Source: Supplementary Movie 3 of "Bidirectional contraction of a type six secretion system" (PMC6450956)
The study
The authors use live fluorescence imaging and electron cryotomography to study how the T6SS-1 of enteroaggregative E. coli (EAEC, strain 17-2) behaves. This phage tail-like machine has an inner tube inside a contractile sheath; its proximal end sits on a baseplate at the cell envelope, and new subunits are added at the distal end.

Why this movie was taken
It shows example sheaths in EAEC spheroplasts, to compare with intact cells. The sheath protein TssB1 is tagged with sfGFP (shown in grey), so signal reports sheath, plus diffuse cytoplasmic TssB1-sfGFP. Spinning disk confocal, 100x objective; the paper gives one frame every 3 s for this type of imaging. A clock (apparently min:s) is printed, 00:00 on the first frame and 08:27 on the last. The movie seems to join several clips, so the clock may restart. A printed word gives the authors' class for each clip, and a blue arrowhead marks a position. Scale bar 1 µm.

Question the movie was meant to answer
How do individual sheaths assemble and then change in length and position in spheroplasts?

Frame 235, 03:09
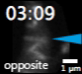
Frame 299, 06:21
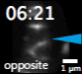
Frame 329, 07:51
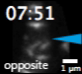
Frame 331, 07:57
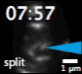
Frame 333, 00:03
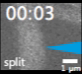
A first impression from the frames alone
The 'opposite' contraction leaves a TssB1 focus at the base, so it may be a very asymmetric split. In the frames, the marked sheath collapses to its distal end at 03:30–03:33, while a faint focus stays at the exact base through 07:57 without growing or clearing. In the third spheroplast the sheath breaks into a large distal and a small basal piece. Inference: both classes may be one failure mode, contraction against two holds, that differs only in where the sheath breaks. The basal focus could be a few sheath rings left on the baseplate, which would raise the question of why it neither regrows nor is recycled. A stalled new assembly is the alternative.

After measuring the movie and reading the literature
Short sheath stub left behind after backwards contraction
In one of one E. coli spheroplast event that the authors call contraction towards the far end, a piece equal to about 0.2 µm of sheath stayed at the starting end for over four minutes, but none of six such events in intact cells left a comparable remnant.

What could not be tested comes first. There is one spheroplast 'opposite' event, no baseplate or ClpV marker, and no way here to read the state of a remnant below the resolution limit. The test of generality that could be run came out against the idea: 0 of 6 intact-cell opposite events leave a basal spot.

The T6SS sheath normally shortens towards its baseplate. In this strain about a third of events instead contract to the far end ('opposite') or break and contract both ways ('split'). The first reader saw a faint TssB1 spot at the old base after the spheroplast opposite event and asked whether it was a lopsided split.

The spot is real (1 of 1 event). The site is dark before the sheath starts there, and after the contraction at frame 243 a spot lies within about half a pixel of that start until the clip ends. The base never goes dark between frames 242 and 243 and its brightness hardly changes, which argues against a new, stalled assembly. Its signal equals about 0.16-0.25 µm of extended sheath, so tens of rings rather than a few.

It also lasts. Basal fragments cleared within roughly 20-45 s in 3 of 3 intact-cell splits and about 70 s in the one spheroplast split; this spot lasts at least 264 s without growing. One measure falls from 0.77 to about 0.6 of the original base signal in the first minute and then holds, so some early loss is possible, whereas the fitted volume changes little. My inference is a base-bound piece that never contracted and so escaped ClpV, which recycles contracted sheath (abstracts). A contracted but uncleared fragment remains a live rival: the fitted start of the spot lies 0.55 px further out than the rod's.

The general claim is not supported. Five usable Movie 2 opposite events keep -0.07 to 0.05 of the base signal, the sixth is spoiled by neighbours, and one of the five has only three post-contraction samples. Visible basal pieces in all three splits show that a remnant of this size would be seen. In these intact cells release at or very near the base fits better than breakage inside the sheath.

The paper plots this event in Supplementary Fig. 1d with at most a faint unlabelled line at the base, and describes opposite events as contracting entirely. Partial contraction to the distal end is already in print. What is left is one probably misclassified example with an unusually long-lived basal piece, worth a count in the authors' raw spheroplast data.

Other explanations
(a) A contracted basal fragment that is not cleared, as in a damaged spheroplast, about 15%: for, same mass, early partial fall and outward shift; against, no brightening, and the contracted distal piece in the same spheroplast disappears by about frame 280.
(b) Immediate new assembly on the same baseplate that stalled, about 10%: against, no dark gap at 3 s and full brightness in the first frame; a restart within 3 s is not excluded.
(c) A separate TssB1 focus or a sheath seen end-on at the same spot, about 12%: against, dark before frame 182 and coincident with the start site within about 0.5 px; one that formed under the extended sheath cannot be excluded.
(d) Noise, ghost or envelope haze, about 3%: against, amplitude 8-13 times its fit error in every window.
(e) The first reader's general claim, that opposite and split are one failure mode differing only in where the sheath breaks: not supported in intact cells (0 of 6). Only breaks leaving less than the detection limit could hide. That limit varies by event: frame-to-frame spread is about 2-9% of the base signal in the five usable events.

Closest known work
NEAREST: PMC6450956 (source, opened): the same event, and split contraction with a basal fragment as a class. Left as new: only that this one example labelled opposite kept a small basal piece for at least 264 s.
PMC6745524 (opened): states that TagA is required for contraction of 'a part or the full-length sheath toward the distal end', and describes bending, breaking and detachment without TagA; no persistent stub in the passages read.
PMC7896307 (opened): sheath breakage without TagA and stabilisation from the baseplate side; no distal-contraction stub in the passages read.
PMC4604203 (opened): EAEC TssF and TssK foci are stable, static and stay with the sheath through elongation, contraction and disassembly; baseplate proteins, not TssB remnants.
PMC7545191 and PMC5511345 (opened, passages): sheath initiation, termination and distal growth, including V. cholerae spheroplasts; no basal remnant in the passages read.
PMC5048182 and PMC4239648 (abstracts only, not opened): ClpV recycles contracted sheath.

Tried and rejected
Splices, drift, bleaching and edge haze checked. A DoG test along the cell edge was not specific: another sheath's vertex gives up to 10.2 against 9.6-10.7 for the focus, so it is not used as evidence. Movie 1's opposite event could not be scored. In Movie 2, clip A is distorted by neighbours and clip E has only three sampled post-contraction frames; both are weak negatives. 'All opposite events leave stubs' was rejected (0 of 6). Brightness alone could not decide extended or contracted.

